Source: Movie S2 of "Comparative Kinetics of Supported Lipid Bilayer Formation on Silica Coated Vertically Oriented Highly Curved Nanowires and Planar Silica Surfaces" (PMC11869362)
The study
The authors let lipid vesicles (POPC, mean diameter about 118 nm) adsorb in a microfluidic channel onto either vertical silica-coated silicon nanowires or flat silica glass, and compare by fluorescence microscopy how supported lipid bilayers form. There are no cells; everything is synthetic lipid.

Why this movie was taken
It is a fluorescence recovery after photobleaching (FRAP) test on the flat glass control, after vesicle addition. About 1% of the vesicles carried 1% Cy5-DOPE, a fluorescent lipid; grey level reports Cy5 signal. Single panel, 185 frames, scale bar 20 µm. No clock is printed; frame interval, bleach position and bleach time are not stated in the text available, and whether FRAP was imaged by TIRF (used for the flat control elsewhere) is not certain. The round ring at upper right and the bright specks are not identified.

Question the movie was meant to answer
How does the fluorescence of the labelled lipid on flat silica change over time around photobleaching, and what does this say about lateral lipid mobility and defects in the layer?

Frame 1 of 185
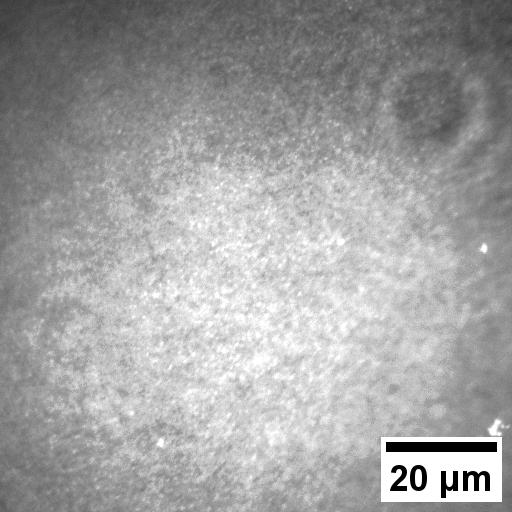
The system is a film of synthetic POPC lipid on flat silica, left after vesicles about 118 nm across were flowed over the glass. Such vesicles stick to silica and, once crowded or strained, typically rupture and merge into a single bilayer resting on a thin water layer. In a fluid bilayer, lipids constantly swap places with their neighbours, so Cy5-DOPE carried in by about 1% of the vesicles should spread through the whole sheet. Bleaching a patch tests this: mobile lipid would bring unbleached Cy5 in from the edges, while unruptured vesicles or isolated patches would trap bleached dye and leave the patch dark.

At this moment Cy5-DOPE covers the surface almost everywhere, with fine mottling and a few bright specks, possibly vesicle clusters or lipid aggregates. The broad brightening toward the middle probably reflects uneven illumination rather than more lipid. The film has no clear bleached patch in its central region, so this is probably the pre-bleach state; the darker, ringed area near one edge is unidentified and may be out-of-focus debris. The texture favours a bilayer: in the same study's recording of film formation on planar silica, unruptured labelled vesicles stand out as separate dots and give about five times stronger grain than the roughly 5% seen here, and the film turns smooth only when a bilayer front sweeps across. Coverage alone still cannot establish fluidity.

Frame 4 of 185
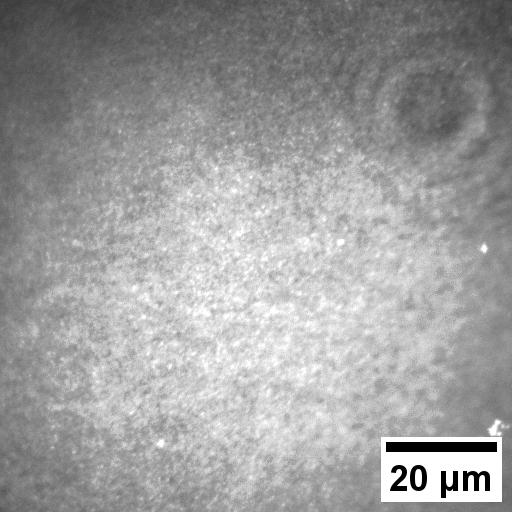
The lipid film is still in its pre-bleach state: no bleached patch has appeared, so nothing here measures recovery yet. Cy5 already dims by about 0.7% per frame, in the outer film as well as nearer the middle. With no pulse given and no lipid gradient made, this is probably dye lost to imaging itself, a loss the later recovery will have to outrun.

The few bright specks stay exactly in place, so they are probably lipid aggregates or unruptured vesicles stuck to the silica. Most of the fine mottling between them instead rearranges from one frame to the next, whereas unruptured vesicles on planar silica, in the same study's formation recording, hold nearly the same pattern. That weakens the packed-vesicle reading and would fit Cy5-DOPE diffusing in a continuous bilayer, although camera noise or shifting laser interference could reshuffle texture too. Part of the pattern does persist: dozens of dim points recur at the same sites, probably single labelled vesicles or small deposits that have not joined the sheet. Only a bleached patch refilling from its edges would show long-range lipid mobility.

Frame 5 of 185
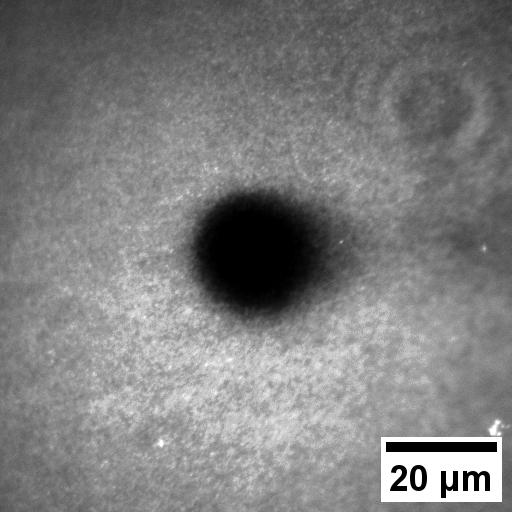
The bleaching pulse has now destroyed the Cy5 fluorescence in a patch of the film whose black core is about 20 µm across, widening to roughly 25 by 30 µm where half the signal is lost; this sets the starting point for recovery. The lipids themselves are probably still there: bleaching normally kills the dye, not the bilayer, so the dark area should not be read as a hole. The core registers no signal at all, so little unbleached Cy5-DOPE remains there, though display contrast may hide a weak residue. It also means that little constant background can be adding to the displayed signal there.

The patch edge fades over several micrometres, and on one side a weaker tail reaches the edge of the field, where the film loses about a third of its signal. Lipid exchange during the pulse could blur the edge, but so could the beam profile; the one-sided tail more likely reflects stray bleaching light. The whole film also drops by about a tenth, far beyond reach of the patch. The specks keep their positions, and those on the tail side dim with the film beneath them, consistent with partly bleached, immobile deposits. Mobility remains untested until Cy5-DOPE enters the patch.

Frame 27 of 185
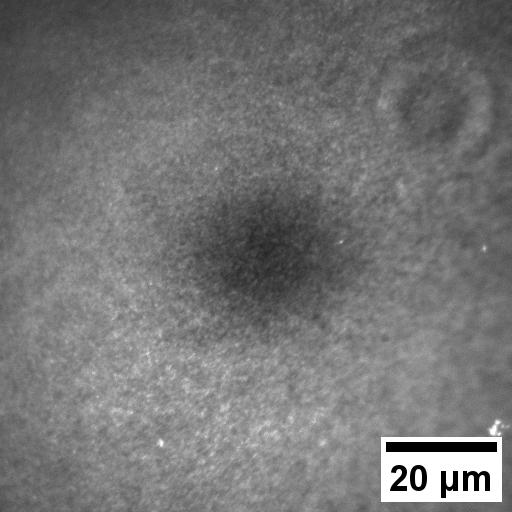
The film is now refilling: unbleached Cy5-DOPE is moving into the patch while bleached lipid moves out, the long-range exchange expected of a connected, fluid bilayer. Signal returns first at the rim while the centre is still nearly black, then the centre lifts to about a quarter of its pre-bleach level. Meanwhile the dark zone loses its edge and widens by more than half. That outward spread argues against Cy5 simply reactivating in place or new vesicles landing, which should brighten the patch without widening it. Only a first-frame rise of about 5% is different: it occurs across the whole field at once, so it cannot be diffusion and is probably reversible dye dimming or a lamp effect. The one-sided tail merges into the patch, shifting its darkest point that way, as diffusion of an uneven bleach would.

Simple diffusion of the starting profile at roughly 2 µm² per frame reproduces the change, and by the later frames it needs no trapped fraction. Largely intact, separate vesicles could not produce this, so that reading is now much weaker. The specks stay fixed, consistent with stuck deposits in a mobile sheet. The surrounding film also dims, as it did before the pulse, probably in part from imaging bleaching, so raw brightness understates recovery.

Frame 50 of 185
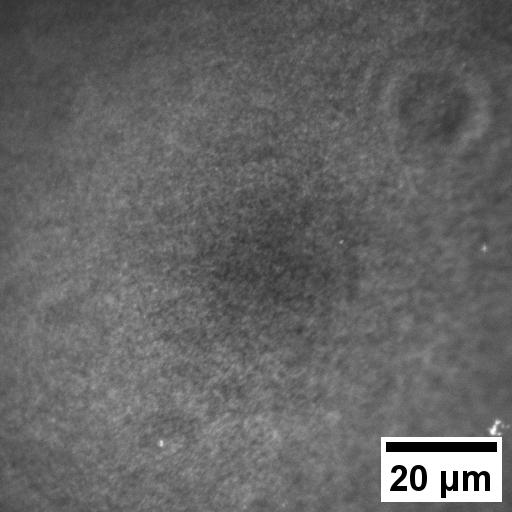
Lipid exchange keeps levelling the Cy5-DOPE gradient: the bleached zone becomes a wide depression with no definable edge, its centre about a quarter brighter while the film around it dims by about 15%. The change is slower than before, as expected of diffusion, where a flatter gradient drives less net exchange and dye must travel farther.

The lost edge bears on the mobile fraction. A large immobile pool of bleached lipid would leave a dark disc with the original border. Any such disc now amounts to no more than about a tenth of the signal, so most labelled lipid is probably mobile. The depression also spreads without stopping at a line, so no large gaps or barriers show here, though small defects could go unseen.

A small part of the dye does not exchange. Dim points fixed in place are scattered through the unbleached film, yet none is found within the former core even as the film there refills. They are probably stuck vesicles or deposits, those in the core having been bleached without drawing new dye from the sheet.

The film dims even far from the patch, at about its pre-bleach rate and too widely for outflow of bleached lipid alone, which supports ongoing imaging bleaching. Stronger light near the middle could also prolong the central dip.

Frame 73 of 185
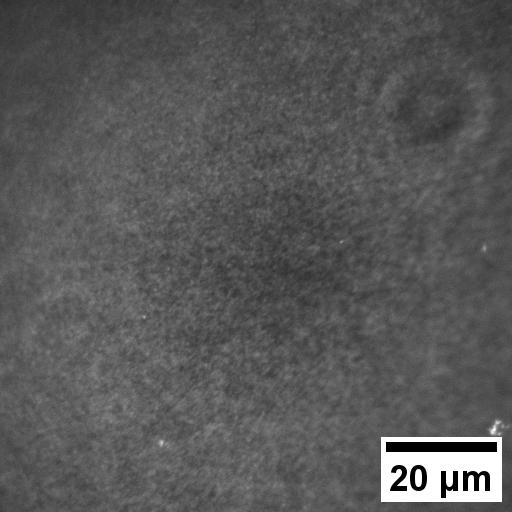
Cy5-DOPE is still flowing into the bleached region, but the inflow is being overtaken by the dye lost to imaging. The centre brightens slightly until about frame 59, its highest level since the pulse, and then starts to fall, ending about where it began, while the surrounding film dims by about 13%. The depression therefore becomes shallower and more diffuse. Imaging bleaching alone should dim centre and surroundings by similar fractions and preserve their ratio. The narrowing difference points to continued lipid exchange; constant background is an unlikely cause, because the freshly bleached core gave no signal.

The levelling is not complete recovery. Against its own pre-bleach level the centre holds only about a third of its signal and the outer film somewhat over half, so dye is still scarcer in the middle.

The stuck specks also fade without moving. They probably exchange little lipid with the sheet, so their fading supports imaging bleaching, although slight defocus could contribute. A small flickering speck to one side of the depression now stands out because the mottled film around it has dimmed; it has been at this site since the start, so no vesicle need have landed. No sharp dark border or patch emerges, so large defects or trapped regions remain undetected.

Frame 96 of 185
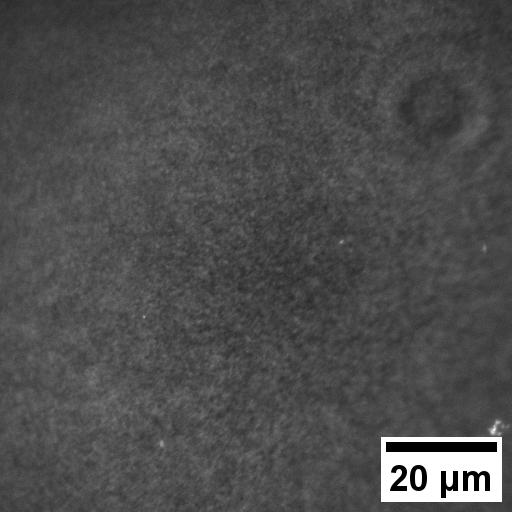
The film has passed the peak of recovery: lipid exchange is probably still smoothing the Cy5-DOPE profile, but imaging bleaching now dominates the brightness. The centre falls by about 8% and the surrounding sheet by about 12 to 13%, so inflow still softens the loss at the centre but no longer outpaces it. The broad depression persists, shallower and without an edge.

This late levelling is weaker evidence for mobility than the early spread of the dark zone, because spatially uneven bleaching now also shapes the profile. A constant background is unlikely to explain it, since the freshly bleached core registered no signal. Measured against the pre-bleach film, the most depleted zone has moved several micrometres from the bleaching site toward the part of the film that was originally brightest. That suggests the remaining dip is increasingly maintained by stronger imaging light there, rather than being a remnant of the pulse; trapped lipid should have kept the original disc.

The small speck beside the depression stays put and point-like, so if it is a labelled vesicle it has probably not fused, since fusion with a fluid sheet should disperse its dye. No new dark gap or boundary appears.

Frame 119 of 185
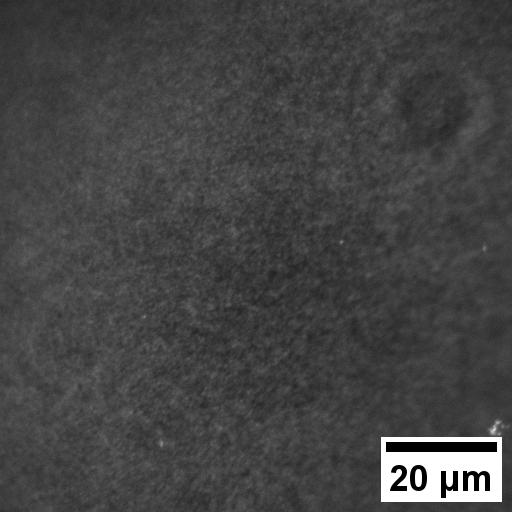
The film keeps losing Cy5 signal with no visible new recovery: imaging bleaching now sets the trend. The centre dims by about 10% and the surrounding sheet by nearly 12%, leaving a faint, broad depression that grades into the film. The centre was probably lit more strongly, since it was the brighter region before the pulse, so dye there should be destroyed faster. That it fades no faster than its surroundings suggests unbleached lipid is still flowing in and replacing part of the loss.

The original disc does not re-emerge as the film dims, again arguing against a large immobile pool of lipid. The most depleted zone continues to drift from the pulse site toward the formerly brightest film, as light-driven loss in a mixing sheet would. The test is becoming less sensitive, however: with so little dye left, a small trapped fraction or submicrometre defect could be lost in the mottling.

The specks stay fixed as they fade, consistent with stuck deposits that exchange little lipid with the sheet. The smallest also varies in brightness between frames, so its weak signal now is not evidence that a vesicle has fused or detached.

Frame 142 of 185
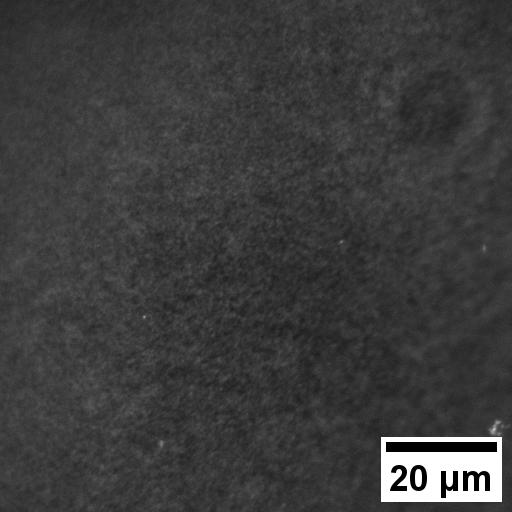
The film shows no new recovery: Cy5 falls by a further tenth or so, in the surrounding sheet and in the old bleached region alike, so dye loss to imaging still outweighs any net lipid inflow. The loss looks smaller than in the early intervals because each exposure destroys a fraction of a shrinking dye pool; that fraction, about 0.6% per frame, has changed little.

A faint, broad dip remains around and beyond the old patch, with no disc or sharp boundary, so this interval adds no evidence of trapped lipid. The dip keeps nearly the same relative depth while everything dims. This would fit a balance in which stronger central light removes dye a little faster and diffusion from the surroundings makes up the difference, although unfinished mixing cannot be fully excluded.

The smallest speck, nearly lost in the previous note, is visible again at the same place. That suggests its deposit or vesicle had neither detached nor emptied its dye into the sheet; its signal merely fluctuates. The other specks also hold position, still behaving as stuck material on a mobile film.

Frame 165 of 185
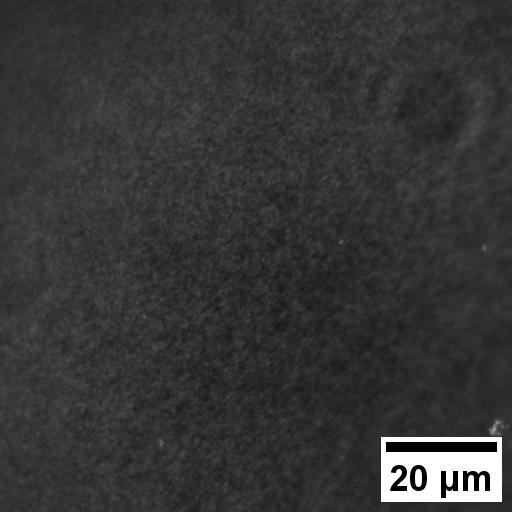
The film shows no new recovery. Its Cy5 signal falls by about another tenth, in the old bleached region and the surrounding sheet alike, as expected if imaging steadily destroys the remaining dye. A level or falling signal is not evidence that the film has stopped being fluid. Measured against the pre-bleach film, dye is still scarcer in the middle than near the edges, so a net inflow of unbleached lipid probably continues; it is hidden because it only offsets the faster bleaching expected under stronger central light.

The remaining dip looks shallow because that originally bright region now appears only slightly darker than its surroundings, and it blends into the uneven shading across the field. No disc or boundary reappears where the patch was bleached. This still gives no sign of a large trapped pool, though the weak signal could hide a small one.

The stuck specks hold position. One beside the old patch looks fainter at the end, but its brightness has flickered similarly before, so this shows neither fusion nor detachment.

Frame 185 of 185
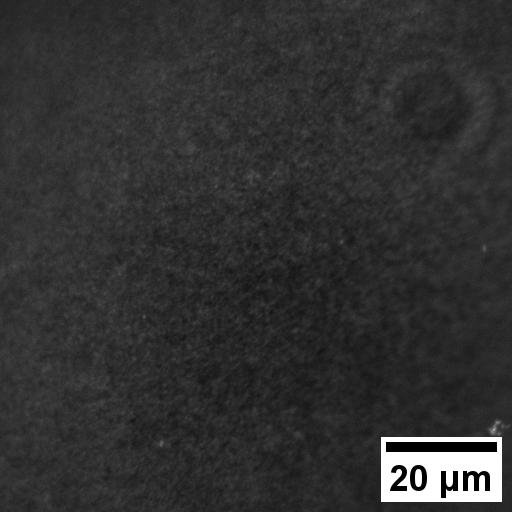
The film ends much as it was in the previous note: Cy5-DOPE dims by about a tenth across the old bleached region and the surrounding sheet alike, so dye loss to imaging continues and hides any remaining inflow of lipid. Only a faint, broad shading remains, spread well beyond the former patch, and the original disc has not returned.

The bright specks hold position while the smallest one brightens briefly and fades again, within its earlier flicker, so no vesicle can be said to have fused or left. The dimmer fixed points also remain scattered outside the old core and absent within it, so stuck material there has not regained dye.

Over the whole movie, the strongest evidence for a connected, fluid bilayer remains the early filling from the rim as the dark zone spread outward. That spread fits diffusion at roughly 2 µm² per frame, which the missing frame interval prevents from being given per second. These last frames add only that no large trapped pool or barrier has emerged: a remaining disc of more than about a tenth of the signal should have been noticeable. Small defects or a minor immobile fraction could still be hidden.

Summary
Synthetic vesicles that stick to silica can rupture and merge into a fluid bilayer, in which neighbouring lipids constantly swap places. Cy5-DOPE, a tracer lipid, shows whether this exchange reaches across the film. In frames 1 to 4 it covers nearly the whole surface and already dims by about 0.7% per frame, probably from imaging. By frame 5 the bleaching pulse has destroyed its fluorescence in a patch with a black core about 20 µm across, probably leaving the lipids in place. By frame 27 unbleached lipid has entered from the rim and bleached lipid has moved out, so the dark zone has softened and widened by more than half. By frame 50 the patch has no definable edge. The centre is brightest again at about frame 59, near a third of its pre-bleach level; from then on, dye loss outweighs recovery there, and the whole film keeps dimming until frame 185 without the original disc returning. Bright specks stay fixed throughout, probably as stuck deposits or vesicles. No clock is shown, so rates can be given only per frame.

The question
The movie answers it largely. Fluorescence falls sharply in the patch at frame 5, returns from the rim by frame 27, levels until about frame 59, then fades everywhere. Filling inward while the dark zone spreads outward is clear evidence of long-range lateral mobility, as expected of a connected, fluid bilayer rather than separate intact vesicles. Simple diffusion at roughly 2 µm² per frame reproduces frames 6 to 28. For comparison, rhodamine-labelled POPC bilayers on glass gave 1.55 µm² per second with nearly full recovery (PMC8280725), but the unknown frame interval prevents a direct match. No lasting disc or sharp barrier appears in frames 50 to 185, and a trapped disc of more than about a tenth of the signal should have been noticeable, so large trapped pools or gaps are unlikely. Small defects and a minor immobile fraction remain possible. The raw recovery is incomplete mainly, it seems, because imaging destroys dye while the patch refills.

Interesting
1. Besides the few bright specks, well over a hundred dim points stay fixed in the unbleached film, while none is found in the bleached core, where about a dozen would be expected. They are probably unruptured labelled vesicles or deposits that were bleached in place and drew no new dye from the fluid sheet. Confidence is moderate that they are stuck, low on what they are. Adding vesicles with separately coloured membrane and contents would distinguish docking, fusion and rupture.

2. The central film is the brightest region in frame 1 but slightly darker than its surroundings by frame 185. Relative to the pre-bleach film, the most depleted zone drifts about 10 µm from the pulse site toward the originally brightest film. Stronger light there may destroy dye faster than diffusion replaces it. Confidence is moderate. Imaging an unpulsed area at several light doses would test this, and fitting bleaching plus diffusion could give a second mobility estimate.

3. Most of the fine mottling reshuffles between frames while the specks stay put, much as in the finished bilayer of the study's planar formation recording and unlike its unruptured vesicles, which keep their pattern. It might reflect fluctuating dye numbers: if evenly mixed, about one lipid in 10,000 is labelled, perhaps tens per resolvable spot. Laser interference or camera noise is equally plausible. Confidence in the cause is low. Fluorescence correlation measurements against an immobile dye film would separate them.

